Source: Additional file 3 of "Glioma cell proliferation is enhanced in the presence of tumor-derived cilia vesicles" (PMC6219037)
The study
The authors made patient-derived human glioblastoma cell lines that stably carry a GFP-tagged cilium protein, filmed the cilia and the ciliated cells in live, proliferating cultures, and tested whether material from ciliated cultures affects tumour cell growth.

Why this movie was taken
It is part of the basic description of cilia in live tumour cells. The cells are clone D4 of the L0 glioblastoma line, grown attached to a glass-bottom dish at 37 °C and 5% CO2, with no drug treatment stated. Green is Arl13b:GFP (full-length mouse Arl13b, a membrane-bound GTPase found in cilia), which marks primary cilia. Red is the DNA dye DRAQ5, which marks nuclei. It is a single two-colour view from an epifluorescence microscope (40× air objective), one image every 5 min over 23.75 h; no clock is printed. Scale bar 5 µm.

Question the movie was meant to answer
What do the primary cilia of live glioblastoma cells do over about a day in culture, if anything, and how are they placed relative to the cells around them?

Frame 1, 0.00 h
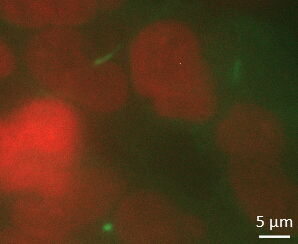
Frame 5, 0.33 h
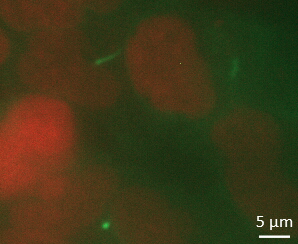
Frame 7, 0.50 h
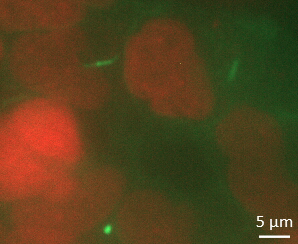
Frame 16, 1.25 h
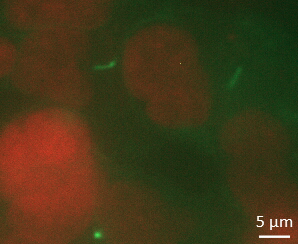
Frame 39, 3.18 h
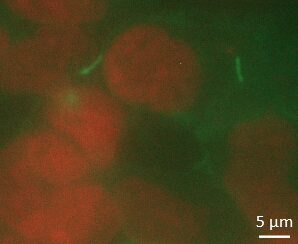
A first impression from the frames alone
The end that followed a neighbouring cell for about 8 h may have been the cilium's free tip. Seen: from 0 to about 8 h one end stays beside the large nucleus and its border line. It advances about 4 µm with that cell between 3.2 and 5.0 h, while the other end moves less, and about 3.5 µm more by 8.1 h. By 8.8-10.1 h the shaft arches from the left cluster and this end dips down beside the nucleus. Later the cilium is held at its upper end beside the left cluster, and the other end swings in the gap. Inference: if identity and polarity are continuous, the free tip was docked on or caught against another cell for hours and then released, which the notes did not state. Cilium-cell adhesion is one explanation; steric pushing is simpler. A change in which end is resolved could also mislead.

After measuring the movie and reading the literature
A cilium's likely tip followed a neighbouring cell
In one tumour-cell cilium, the probable free tip stayed within about 1.5 µm of a neighbouring cell's nucleus edge for eight hours as that cell moved 4 µm towards it and 6 µm back, but it also slid along that edge, so it may have been loosely trapped rather than attached.

First, the limits. This is one cilium and one there-and-back movement, in one focal plane, with no centriole or membrane marker. Attachment was not tested and cannot be from this movie. The test that could be run, whether the end stayed at a fixed point on its neighbour, came out against fixed docking.

The following itself is real. A cell with a large nucleus moved its near edge about 4.4 µm towards the cilium in three hours and then about 6.2 µm back. The adjacent cilium end moved 3.5 and 5.6 µm with it, the opposite end 1.9 and 1.8 µm. The adjacent end lay within 1.5 µm of the nucleus edge in 50 of 50 frames read. The link survives removing the motion of the other end and the upper-left nucleus (0.90). A second cilium did not follow, and a nucleus on the right hardly moved.

Several measurements weaken it. Part of the motion is shared with the left-hand cells. Over slow steps the other end moved the same way in 5 of 6, against 6 of 6. During the withdrawal, short steps did not couple at all. The reader's extra 3.5 µm after 5 h is mainly downward sliding.

Is that end the tip? Probably. The cilium is one unbroken object through frames 136-163, though foreshortened for part of that time, with the former right end becoming the lower one. Later the upper end stays by the left cluster while the large nucleus leaves, and the lower end swings free with a bulb. In a fixed cell of the same clone the bulb is the tip, opposite the centrosomal PCM1. In this movie that remains inference.

Cause is untested. The end slid over 5.4 µm relative to the nucleus, showed no clear recoil at frames 102-104, and was still within 1.1 µm of the same nucleus afterwards. A flexible, tilted cilium lodged in a cleft would behave so, as its projected span ran from 3.2 to 8.5 µm. I put loose trapping at about 60%, adhesion at 15-20%, a base at that end at about 12%.

None of five other movies shows a second case by eye; in one a cilium lies along a neighbouring nucleus for hours. The source legend already says this cilium appears to contact neighbours, in its later downward turn. Hours-long cilia-cilia adhesion and beta-cell cilia confined against neighbours are known. What is left is one dynamic example of a familiar arrangement.

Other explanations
1) True tip-to-cell adhesion, about 15-20%. For: following on withdrawal as well as advance (3 of 3 slow steps each), and a fairly straight, longer cilium at frames 62-82. Against: 5.4 µm of sliding relative to the nucleus, gaps of 1-1.5 µm in 8 of 50 frames, no short-step coupling during withdrawal, no clear recoil (about 1.6 µm over 10 min at 102-104), and the end remains beside the same border afterwards. A sliding adhesion is not excluded.
2) The right end is the base, rooted in the large-nucleus cell, about 12%. For: a base would follow its own cell both ways. Against: continuity at 136-163, the upper end staying with the left cluster later, and the bulb on the lower end. An end swap during the foreshortened frames 142-150 is unlikely but not strictly excluded.
3) Optical: the resolved end changes with focus or merges with the border line, about 6%. For: dim at 76-88, merging at 40-50. Against: the excursion is about ten times the reading error and is seen in bright frames.
4) Shared tissue or stage motion as the whole cause, about 3%. For: the left group moves partly in step (0.74, 0.83). Against: right-hand nucleus nearly still, and partial correlation 0.90 after removing the left end and upper-left nucleus.

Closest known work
Nearest opened: PMC3541541 (passages): primary cilia of MDCK cells make glycoprotein-dependent contacts with other cilia lasting hours to days, starting tip-to-shaft. Same: hours-long cilium contact that can end. Different: partner is a cilium; adhesion to other cells is only proposed. PMC11502866 (passages): beta-cell cilia in narrow gaps touch and indent neighbouring cells, mostly attributed to spatial restriction, with a gap of a few nm. Same geometry; different: still images by electron and expansion microscopy. PMC13732483 (passages): whether contacts are instructed or passive, in C. elegans cilia-cilia pairs. PMC6219037 (source): contact of this cilium with neighbours is stated. Left as new: a time course in one cilium of the probable tip keeping beside a moving neighbour in both directions. Search hits only, not opened: PMC3541542, PMC9789380, PMC12848617, PMC7105448, PMC10571910.

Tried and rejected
Automatic ridge tracing of ends (leaked into the border line). Duplicated frames (none). Stage drift (right-hand nucleus nearly still). Pure pushing (the end also followed on withdrawal). Fixed-point docking (5.4 µm of relative height change). A shared 3.5 µm advance after 5 h (edge static in x). Short-step coupling as proof: fails at frames 40-70 (-0.26 raw, -0.05 filtered). The edge detector had outliers near 58-60, median-filtered from a check on. Upper-left nucleus tracking had poor frames (minimum score 0.42), so controls using it are approximate and left-cell anchoring was not proved from it. The circular-shift null (none as high as 0.96) rests on one excursion and is not a population test.

